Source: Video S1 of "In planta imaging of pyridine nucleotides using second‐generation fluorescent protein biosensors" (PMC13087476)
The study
The authors make Arabidopsis lines carrying fluorescent sensors for NADPH or the NADH/NAD+ ratio in the cytosol or plastids, and test them in several tissues with different instruments.

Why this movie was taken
It tests the NADH/NAD+ sensor in plastids of a living pollen tube. Pollen was germinated on agar medium for about 4 h, without inhibitor or oxidant. The tube expresses mCherry-SoNar from the pollen promoter LAT52, sent to the plastid stroma by a transit peptide (TKTP). Spinning disk confocal, one frame every 2 s for 5 min; printed clock in min:s; scale bar 10 µm. Three stacked panels of the same field: top, SoNar signal (excitation 405 nm, emission 520 nm, shown red); middle, mCherry reference (excitation 561 nm, emission 610 nm, shown green); bottom, 405/561 ratio in pseudocolour, scale 0 to 0.53, black/blue low and red/white high. A higher ratio means higher NADH/NAD+. The panel colours are false colours. The sensor name comes from the caption, not from the frames.

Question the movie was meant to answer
What do individual plastids do in the pollen tube over time, and does their NADH/NAD+ signal stay the same or change?

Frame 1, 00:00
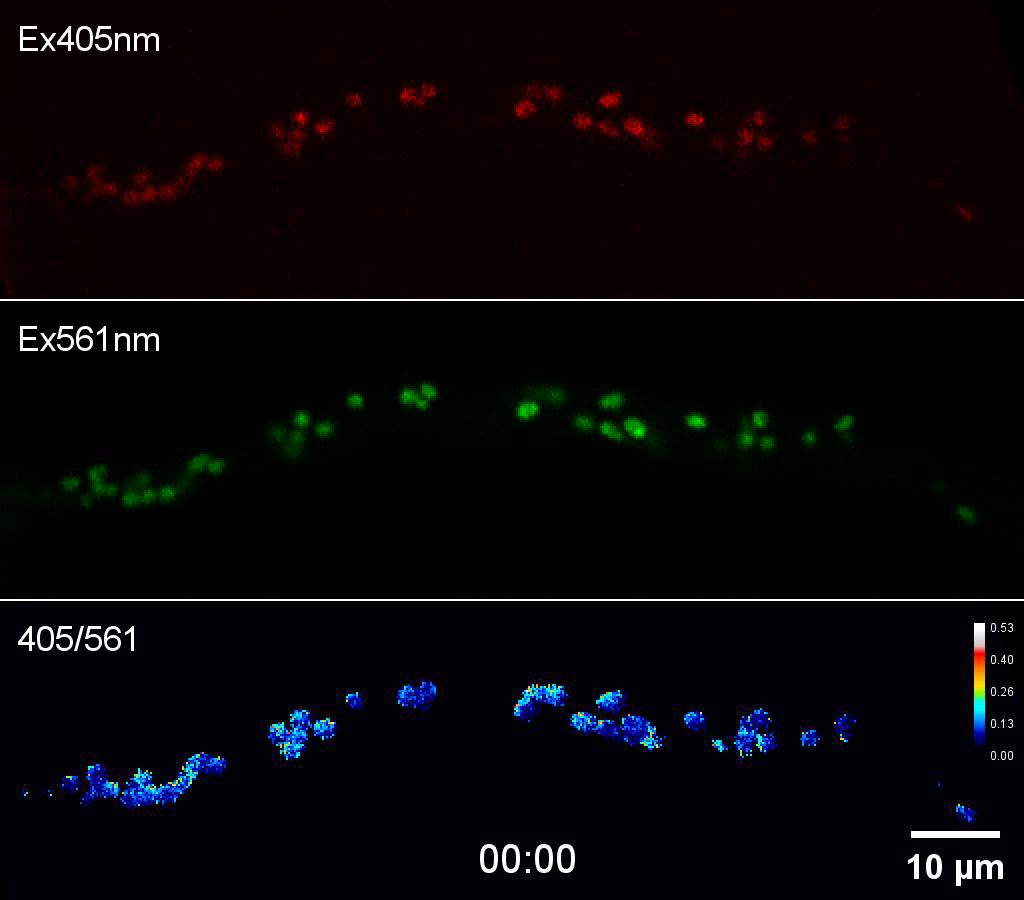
The pollen tube is a single tip-growing cell that delivers the sperm cells, and its non-green plastids must run on imported sugar rather than photosynthesis. In Arabidopsis pollen, plastid glycolysis and pyruvate dehydrogenase are thought to make NADH in the stroma while supplying carbon for fatty acids; fatty acid synthesis and plastid malate dehydrogenase reoxidise it, the latter passing the surplus out as malate (PMC9763403). SoNar in the stroma reports the balance between NADH and NAD+, and the fused mCherry corrects for how much sensor each plastid holds. With no drug or oxidant added, the movie asks how steady this balance is while the cell carries its plastids about, normally by myosin on actin cables.

At the start, some thirty plastids, each roughly 2 µm across, lie as rounded bodies, alone or in clusters along the tube, with sparse stretches between them. mCherry is confined mostly to these bodies, so the sensor is well targeted. Most plastids have a ratio of about 0.05–0.15. The ratio is uncalibrated and low only on the display scale, so it does not say whether the NAD pool is oxidised; in earlier sensor work, pollen plastids had a higher NADH/NAD+ than the cytosol (PMC9763403). Higher values sit mainly in dim plastids and at edges, where weak signal or movement between exposures makes the ratio unreliable, so real differences between plastids remain unproven. One frame cannot show transport, and no growing tip is identifiable.

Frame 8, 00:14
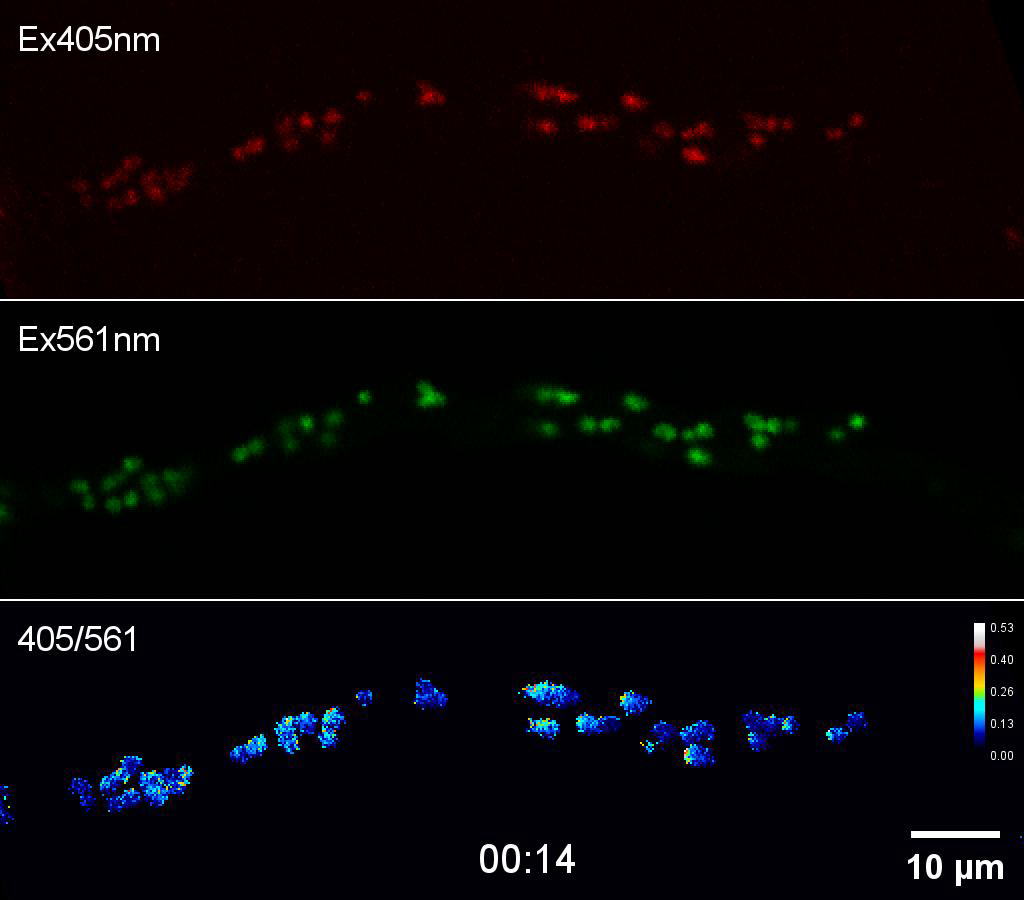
The tube is carrying its plastids along its length in both directions, each at its own pace. Two well-labelled plastids from the mid-tube groups travel roughly 8 and 10 µm forward in 14 s (about 0.6–0.7 µm/s), one drawing level with a slower neighbour. Between such forward movers, another plastid runs backward nearly 5 µm in 12 s (0.4 µm/s), and one just ahead of it slips back about 2 µm. The lone plastid far ahead leaves the field, and a new plastid enters behind. Opposed movement within one cell rules out simple stage drift and fits myosin pulling organelles along separate actin cables of opposite polarity, with slower plastids probably less engaged or crowded. In other pollen tubes cortical lanes run tipward and a central lane returns (PMC6321563), but this movie does not yet show lanes.

The ratio stays mostly near 0.05–0.15 in forward, backward and slow plastids alike, so transport brings no common redox shift, although the fastest forward plastid drifts from about 0.06 to 0.09 while well labelled. Its high trailing edge partly reflects motion between the two exposures; parked plastids show the same edge more weakly.

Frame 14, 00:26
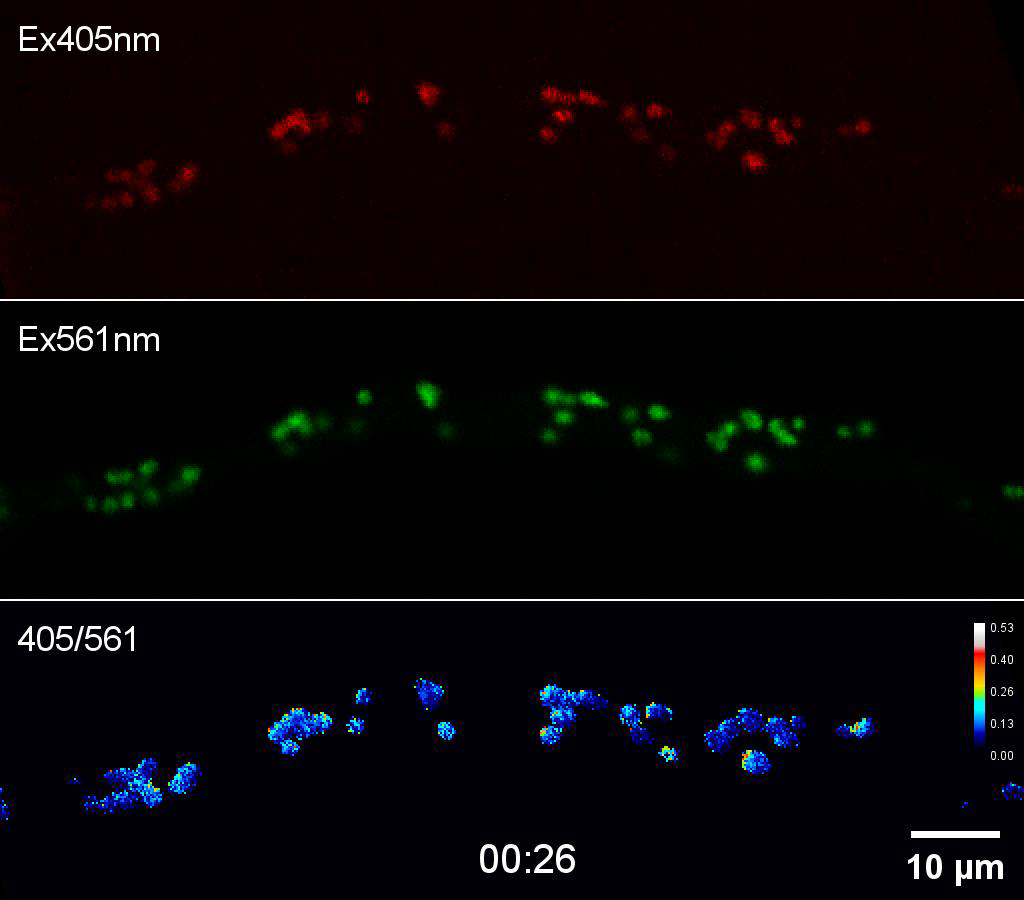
The pollen tube keeps moving plastids in both directions at once. One mid-tube plastid runs backward at about 0.5 µm/s, passing between plastids that are moving forward beside it. A dim plastid further back also retreats about 7 µm in 10 s. Meanwhile the bright plastid of that mid-tube group advances steadily at about 0.5 µm/s, while a solitary plastid and a small clump behind it barely move.

Passing within 1–2 µm cannot be bulk drift; it again fits separate actin cables of opposite polarity, since plant myosins move toward the barbed end. The backward runner's path between forward ones hints at the central return lane known from other pollen tubes, but one focal plane cannot settle this.

Forward, backward and parked plastids mostly stay near 0.05–0.15, so direction has no clear redox signature. The highest values remain in a dim plastid and at edges, where the ratio is least reliable.

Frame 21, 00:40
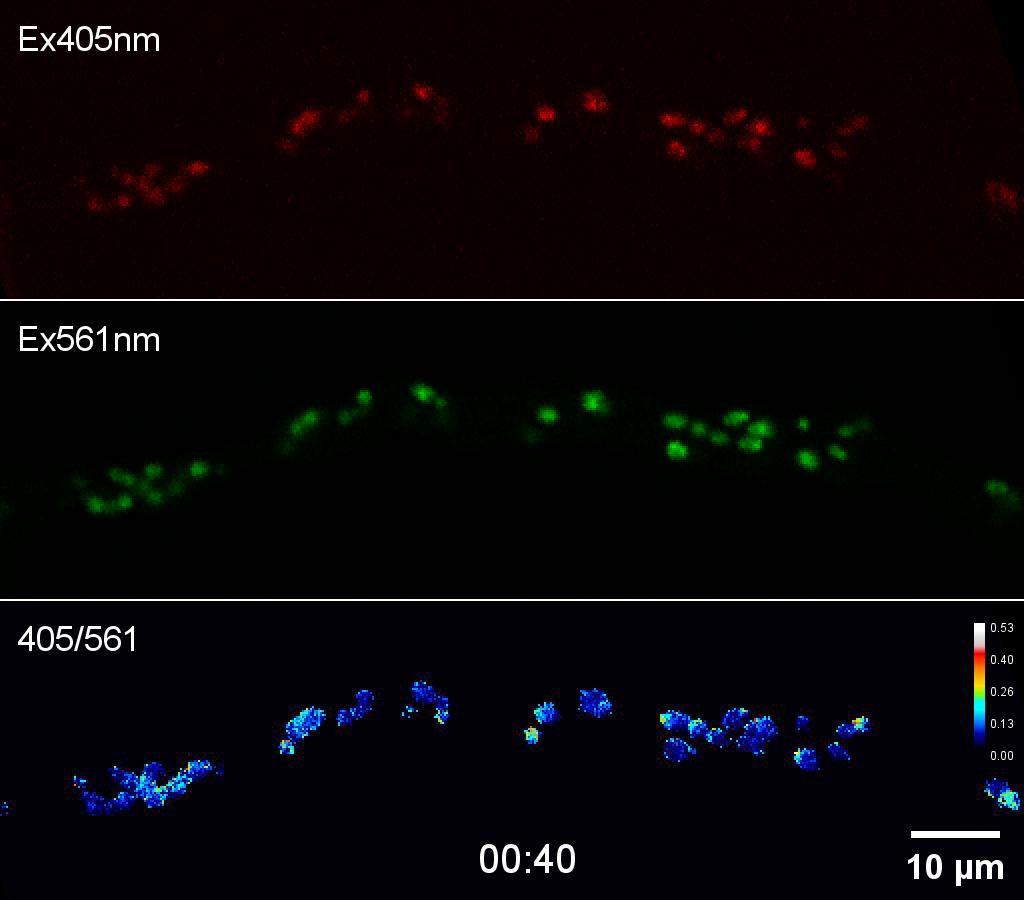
The tube is sorting plastids that had been packed together: the tight mid-tube group of four breaks up. One runs ahead about 9 µm in 10 s, nearing 1 µm/s, then stops among plastids further on and stays there for the last 4 s. Another creeps forward about 4 µm, while the remaining two slip back about 2 µm. Such run-and-stall motion suggests that clusters are temporary traffic rather than tethered units, with plastids probably gaining and losing myosin-driven traction on actin. Crowding could also explain the halt. Meanwhile a plastid along the opposite flank advances steadily at about 0.4 µm/s, and the groups behind stay nearly parked. Forward traffic on both flanks is compatible with cortical lanes, but a backward plastid near one flank weakens the case for a purely central return.

Ratios are not perfectly constant even in well-labelled plastids. The runner reads about 0.05 in its sprint and 0.09 once stopped, where overlapping neighbours may contribute. The flank plastid climbs from about 0.10 to 0.12 by 00:34, then returns to 0.07 by 00:40 while moving throughout. Its mCherry dips at the peak, so focus is a likely cause, but a small reversible NADH/NAD+ change is not excluded. High ratios also appear in one retreating plastid as its signal fades, and in a dim one entering from ahead, where weak signal is the likelier cause.

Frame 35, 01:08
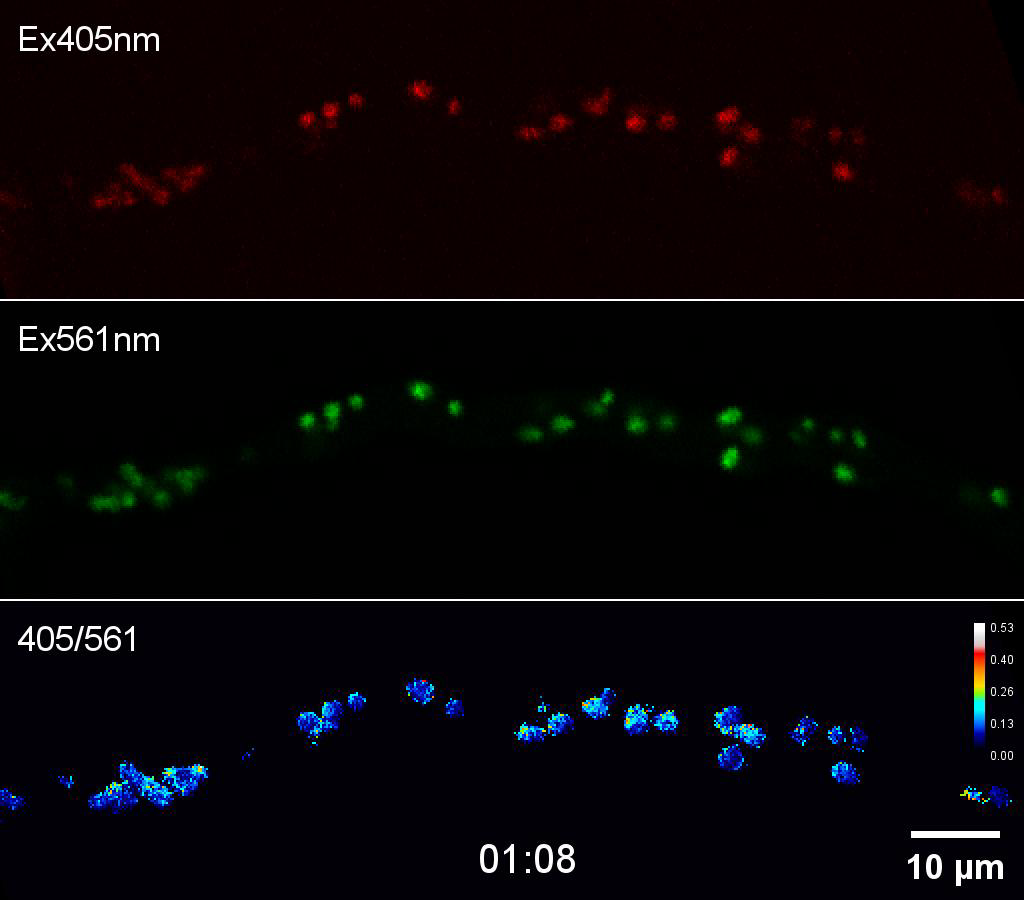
The tube keeps reshuffling its plastids, and clusters form as readily as they break up. Mid-tube plastids draw into a single-file chain by about 00:54–00:58, which by 01:08 has dispersed, several members apparently having slipped backward. Single file suggests a shared actin cable, with members stalling and then leaving; this supports the traffic reading over fixed tethers, though actin is not labelled.

The group behind sheds plastids too: one backs about 10 µm between 00:48 and 01:04, at 0.6 µm/s, past a solitary plastid and into the clump to its rear, while two others move into the sparse stretch ahead, at roughly 0.5–0.8 µm/s. The bright plastid on the opposite flank advances about 6 µm, slowing as it comes level with a nearly parked neighbour, while the rearmost cluster hardly moves.

These two bright neighbours, the most reliable here, stay mostly near 0.05–0.15 throughout. Raised values in the chain and its dispersing members are patchy, often at edges, so no sustained NADH/NAD+ change is shown. The dim, high-ratio plastid fades from view by 00:50, probably out of focus, leaving its redox state unresolved.

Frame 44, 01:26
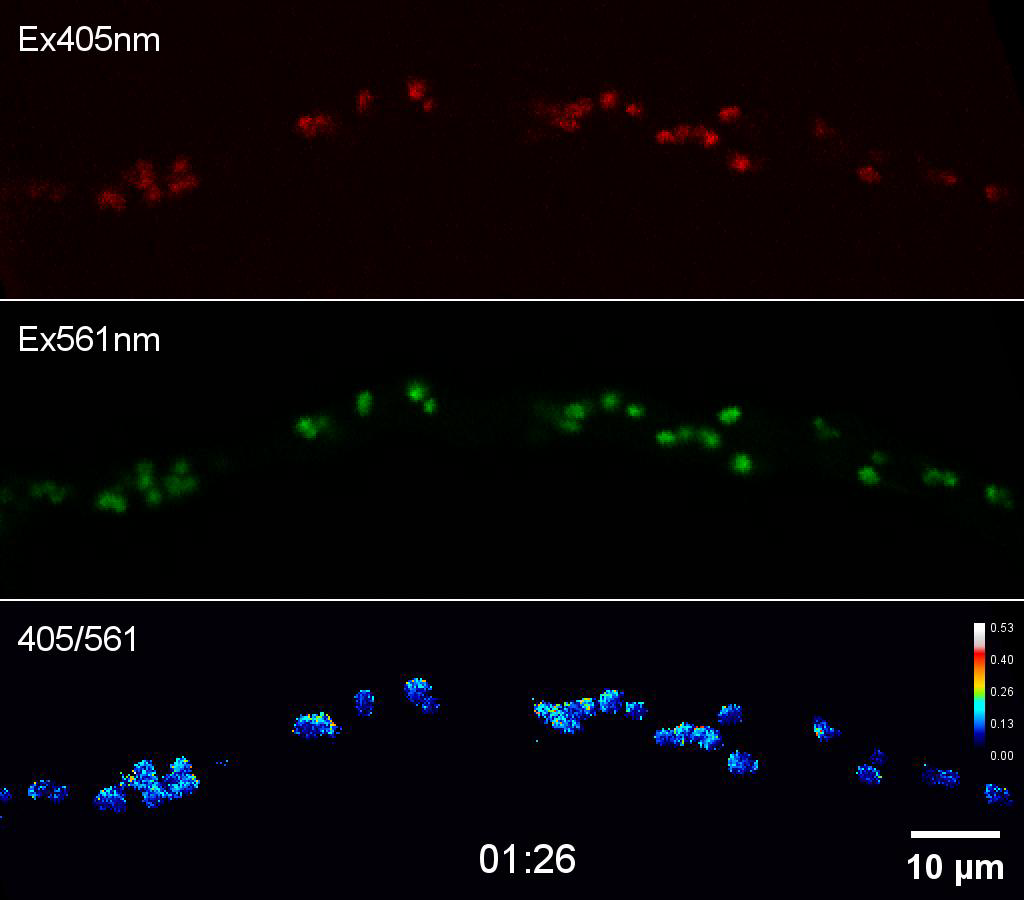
The tube is jamming plastids together again, this time from both directions. A well-labelled mid-tube plastid advances about 3 µm and stops by about 01:20, while dimmer ones next to the bright pair ahead slip back about 5 µm or more. They meet in a new file of three that holds to 01:26. Behind it, mid-tube plastids pack into a clump, and further back another retreats nearly 3 µm to rest against a parked neighbour. Converging traffic strengthens the case for crowding, or loss of traction where opposed actin cables meet; actin itself is unseen. Of the bright pair, one stays fixed, while the other starts moving only around 01:20 and gains about 1.5 µm.

A faint leading plastid with a raised ratio at 01:08 appears to be the one that then slips back about 2 µm and brightens in mCherry; its ratio falls into the low range. That favours weak signal or motion between exposures over real reduction. Elsewhere, no sustained NADH/NAD+ shift accompanies jamming.

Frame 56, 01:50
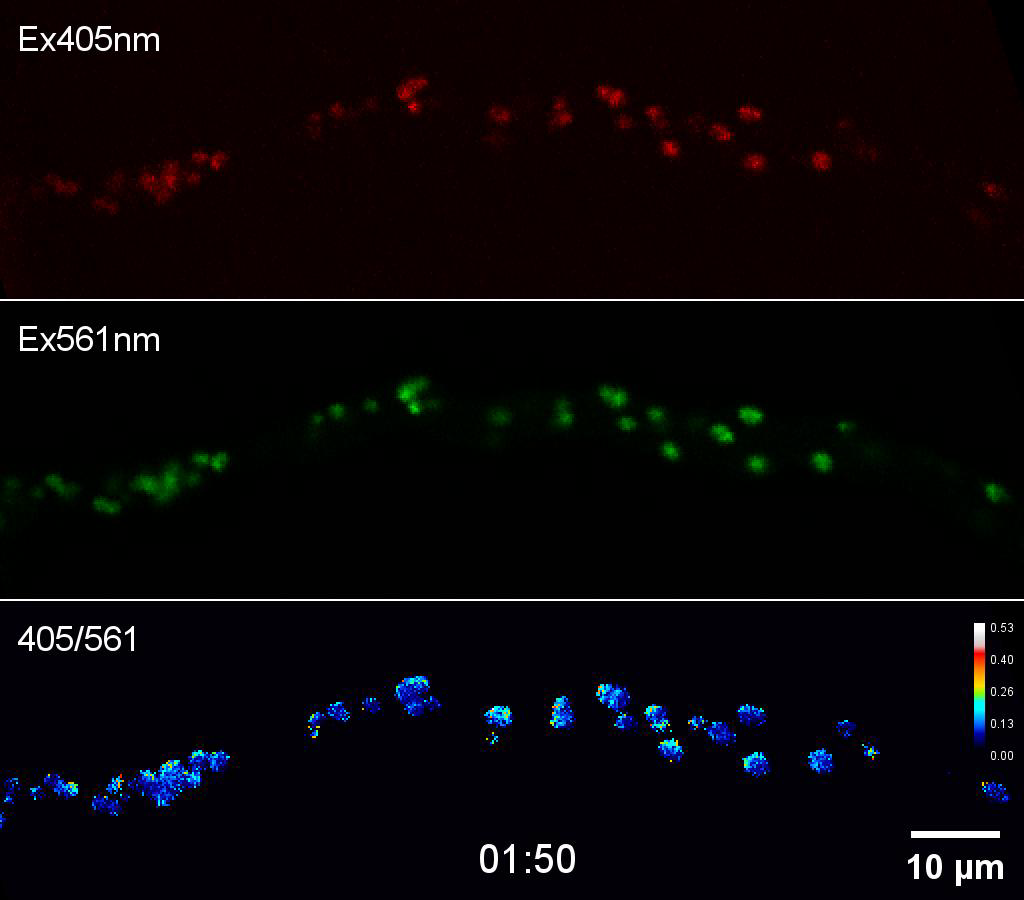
The tube clears the mid-tube jam by pulling it apart in both directions. From about 01:34 the clump's dim rear plastid drifts back nearly 4 µm at only 0.2 µm/s, while its front members edge forward late. The file of three holds for about 20 s and breaks only by 01:50; its middle member is then hard to identify. Meanwhile the plastid ahead of the bright pair retreats about 5 µm in bursts as the pair creeps forward roughly 2 µm, so new traffic is converging there. The parked rear cluster now stretches forward about 3 µm, showing that its members were not permanently anchored. Probably traction is patchy, with plastids released one by one.

Bright plastids stay low in ratio throughout. The dim backward drifter, however, keeps a modestly raised ratio from 01:38 to 01:50 while moving slowly, so motion between exposures explains it poorly. Weak or defocused mCherry remains likely, but slightly higher NADH/NAD+ in this plastid cannot be excluded.

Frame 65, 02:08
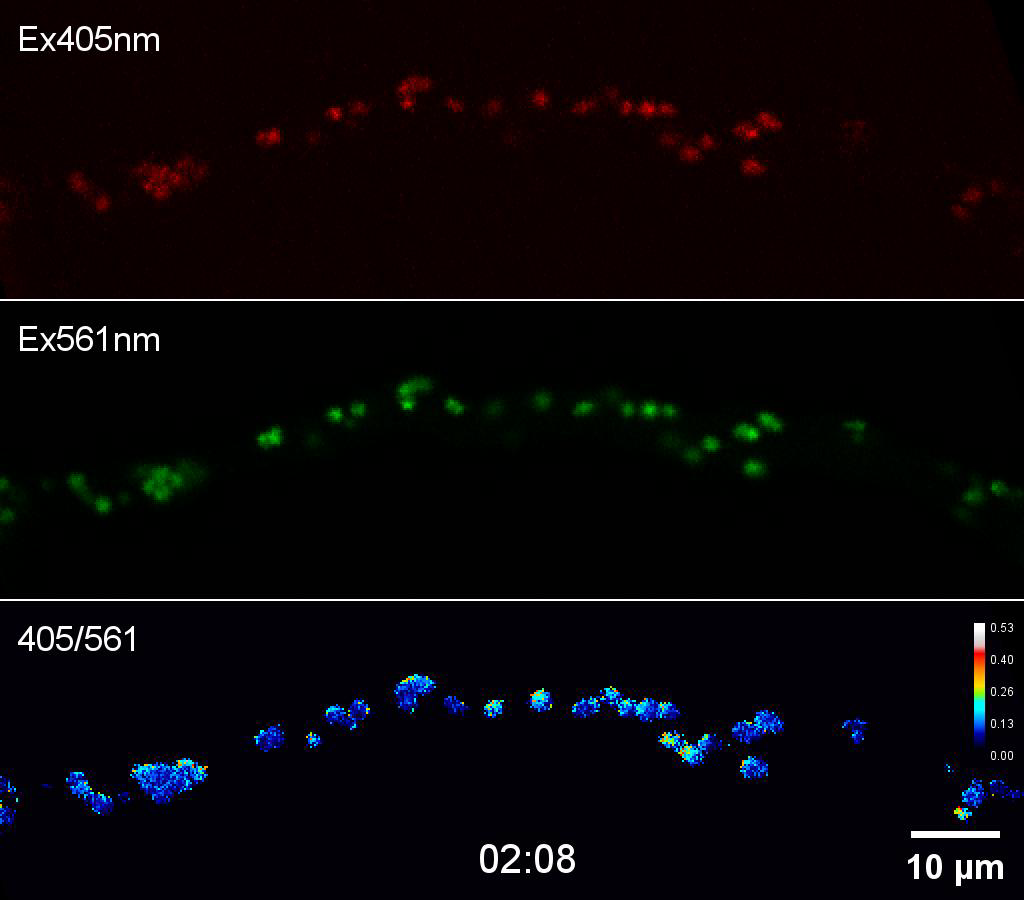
The tube builds two new jams by different routes. Along one flank, a mid-tube pair splits by 01:56; one member advances about 7 µm at 0.4 µm/s, falling in behind the bright plastid, which itself moves about 4 µm toward a nearly parked neighbour. This file needs only a stalled leader, so opposed cables are not required for jamming. Near the other flank, traffic does converge: a plastid runs backward past the bright pair, initially near 1 µm/s, and meets one advancing at about 0.45 µm/s beside a slow neighbour by 02:04. By 02:08 this group is spreading, and who is who is uncertain. The rear cluster now releases its front members, which travel nearly 6 µm, supporting piecemeal release.

The backward runner is a useful internal test: low in ratio at 01:50–01:52, it reads higher only as it speeds up and its mCherry dims at 01:56, probably a motion or focus effect. Well-labelled plastids stay mostly low, including those in the file, so neither jamming nor release visibly shifts NADH/NAD+.

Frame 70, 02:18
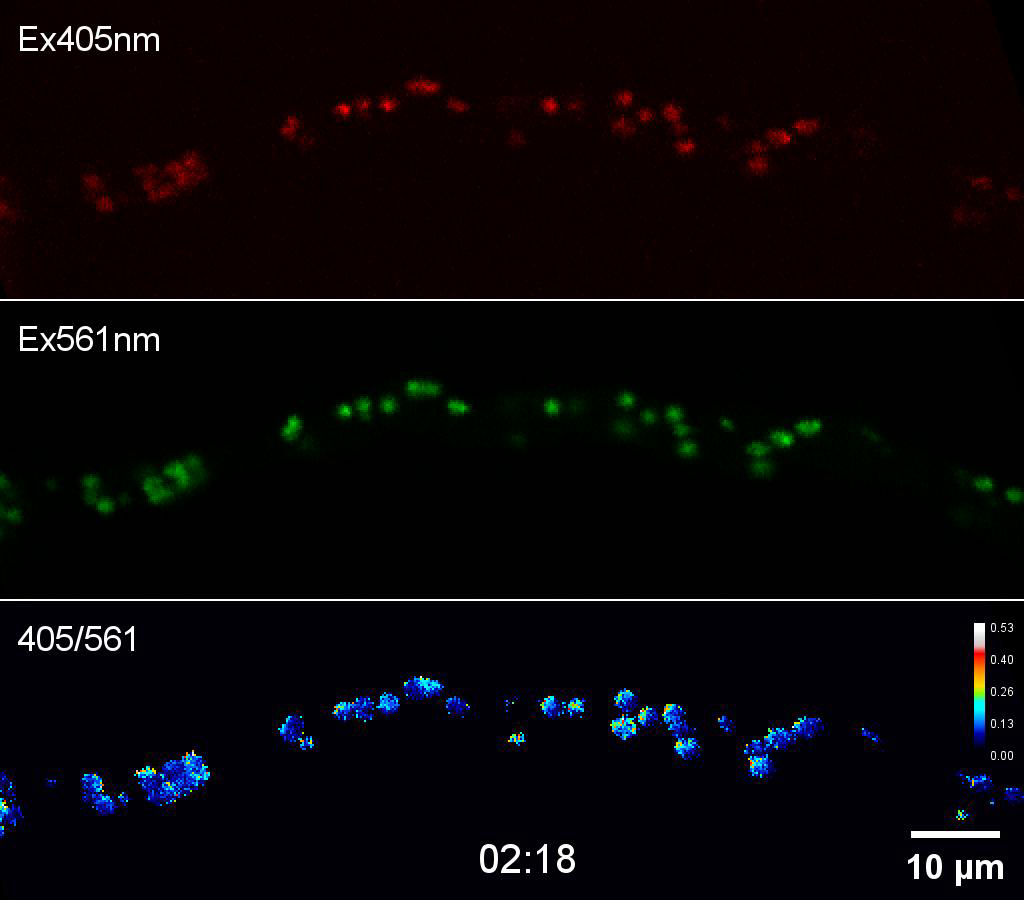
The tube takes both jams apart again, mainly by releasing their leaders first. In the flank file, the front plastid runs ahead about 6 µm at 0.6 µm/s, while those behind gain only 2–3 µm. A dim plastid travels backward beneath them at about 0.5 µm/s. In the converging group, one plastid moves forward about 5 µm and falls in behind the bright pair, which waits until about 02:10 and then advances 4 µm, leaving its neighbour nearly parked. Their near-matched motion fits a shared actin track, though actin is unseen. Further back, a plastid slips about 2 µm out of a clump toward slowly advancing ones, starting another file.

The backward plastid keeps a patchy, modestly raised ratio for 10 s, whereas its neighbour falls to low as it stalls and its mCherry brightens, favouring a focus effect there. The dimming leader stays low, so dimness alone does not force high values; slightly higher NADH/NAD+ in the backward plastid remains possible but unproven.

